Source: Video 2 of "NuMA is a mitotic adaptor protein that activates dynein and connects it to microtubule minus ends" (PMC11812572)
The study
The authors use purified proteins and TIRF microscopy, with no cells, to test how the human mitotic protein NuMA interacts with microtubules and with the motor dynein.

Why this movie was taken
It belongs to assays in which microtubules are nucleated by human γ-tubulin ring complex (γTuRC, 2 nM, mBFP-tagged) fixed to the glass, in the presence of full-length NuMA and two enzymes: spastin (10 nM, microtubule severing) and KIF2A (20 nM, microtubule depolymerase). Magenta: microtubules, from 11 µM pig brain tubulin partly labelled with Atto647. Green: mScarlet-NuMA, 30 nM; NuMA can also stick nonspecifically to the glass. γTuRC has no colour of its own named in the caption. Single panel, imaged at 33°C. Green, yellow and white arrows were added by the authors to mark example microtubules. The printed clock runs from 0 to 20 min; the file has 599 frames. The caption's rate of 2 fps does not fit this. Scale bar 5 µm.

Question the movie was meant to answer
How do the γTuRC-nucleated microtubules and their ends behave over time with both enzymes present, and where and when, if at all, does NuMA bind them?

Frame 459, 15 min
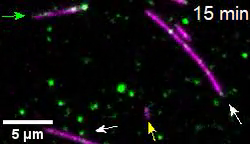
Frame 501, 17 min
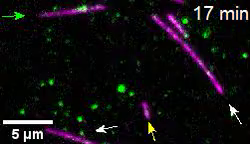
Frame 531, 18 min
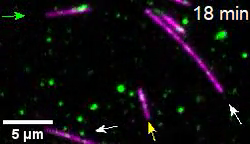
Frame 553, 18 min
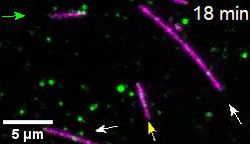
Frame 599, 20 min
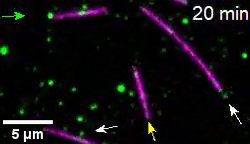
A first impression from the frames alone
NuMA arrives late and stays at a receding, presumably uncapped minus end. Seen: this end leaves its long-held position after about 14 min and stays free of lasting NuMA while it recedes. A bright NuMA spot then appears at it between frames 553 and 564, where no spot lay before, and is still there at 581 and 599. The notes record the spot wobbling sideways with the end while glass-bound NuMA stays still. The yellow-arrow base, held and probably capped, stays bare over the same period. Inference: NuMA may need a minus end freed of γTuRC. It is a single lasting event, and γTuRC is not imaged.

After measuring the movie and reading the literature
NuMA lands late on a freed microtubule end
On one microtubule whose starting end had come loose and was shrinking, a lasting spot of the protein NuMA appeared late at that end and no further shrinking was clearly seen, which is what the authors already describe for this movie.

γTuRC both starts a microtubule and caps its minus end. Here spastin and KIF2A can remove that cap, and KIF2A then shortens the exposed end. The first reader saw a NuMA spot appear late at the end of the green-arrow microtubule that had left its position, and guessed that NuMA needs an end freed of γTuRC.

Two things cannot be tested in this movie: γTuRC is not shown, and a single event followed for about 85 s cannot prove that NuMA caused anything.

What is seen holds up. The end recedes, at about 5 and then 10 nm/s, until about frame 553. A bright spot appears at frame 557, is present in 22 of 22 remaining distinct frames, and brightens more than threefold. The same detector found no comparable lasting spot at 0 of 3,000 microtubule-free positions over the receding period, while it does find this one. Among tracked ends, NuMA settled on 1 of 2 that moved and 0 of 1 that was held throughout; the white-arrow end recedes with bright NuMA in only 1 of 112 distinct frames. Release alone is thus not enough within the movie.

Two points are weaker than they look. Recession appears to stop on landing, so NuMA sits on a stopped rather than a receding end; but this is clear only at a low threshold, where the spot's own light may help, and not at higher ones. The wobble is larger than that of glass spots, yet it does not follow the tube once slow drift is removed, so it does not show that the spot rides on the tip. The reader's refutation, a spot that stays while the end moves away, was not seen, but the end hardly moved after landing.

The movie was published to show exactly this. The caption describes a released end that NuMA caps and stabilizes only after some time, with the green arrow as the example. The lower row of Fig. 6C appears to be this same microtubule, marked NuMA-capped at 18:36 and 19:56. Fig. 6 adds kymographs, counts and lifetimes, and Fig. 5 images γTuRC with a random-surface control. The Discussion concludes that NuMA accumulation requires uncapping. Earlier work had established KIF2A/spastin uncapping and NuMA recruitment to freshly cut minus ends in cells. Videos 1 and 3 show NuMA at minus ends but lack the release step.

The finding is real, its interpretation agrees with the authors' population data, and nothing in it is new.

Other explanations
1. NuMA adsorbed on the glass beside the end by chance. For: the spot does not travel, sits ~0.5 px to one side, and its wobble does not follow the tube after detrending. Against: 0 of 3,000 glass positions had such an event, and its arrival and brightening are at the end. About 4%.
2. The end met NuMA already on the glass. Against: no lasting spot at the site before landing. Below 1%.
3. It is a plus end. Against: the opposite end shows the growth and abrupt shrinkage of a plus end, and Fig. 6C labels it minus. Below 1%.
4. Drift, repeated frames or display artefact. Against: steady reference spots, 22 consecutive distinct frames. Display saturation limits only the late intensities. Below 1%.

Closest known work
PMC11812572 (source, opened): same event and interpretation, quantified; nothing new is left.
PMC10450741 (opened, passages): same KIF2A/spastin uncapping and treadmilling, minus-end loss 10-30 nm/s; NuMA not in the passages read.
PMC5706958 (opened, passages): NuMA recruited to laser-made minus ends in cells, independently of γ-TuRC, CAMSAP1 and KANSL1; no purified γTuRC release.
PMC11623564 (opened, passages): NuMA C-terminus binds and suppresses minus-end dynamics in vitro; no γTuRC release in the passages read.
PMC10940162 (abstract only): CAMSAP2/3 induce release from γTuRC; the source says NuMA does not.

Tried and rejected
Chance landing (0 of 3,000 positions, a check, replacing the rough odds); pre-existing spot; drift; wobble as evidence of tip binding (rejected); first white/yellow measurements (misplaced, redone); arrest at middle and high thresholds (not decisive).

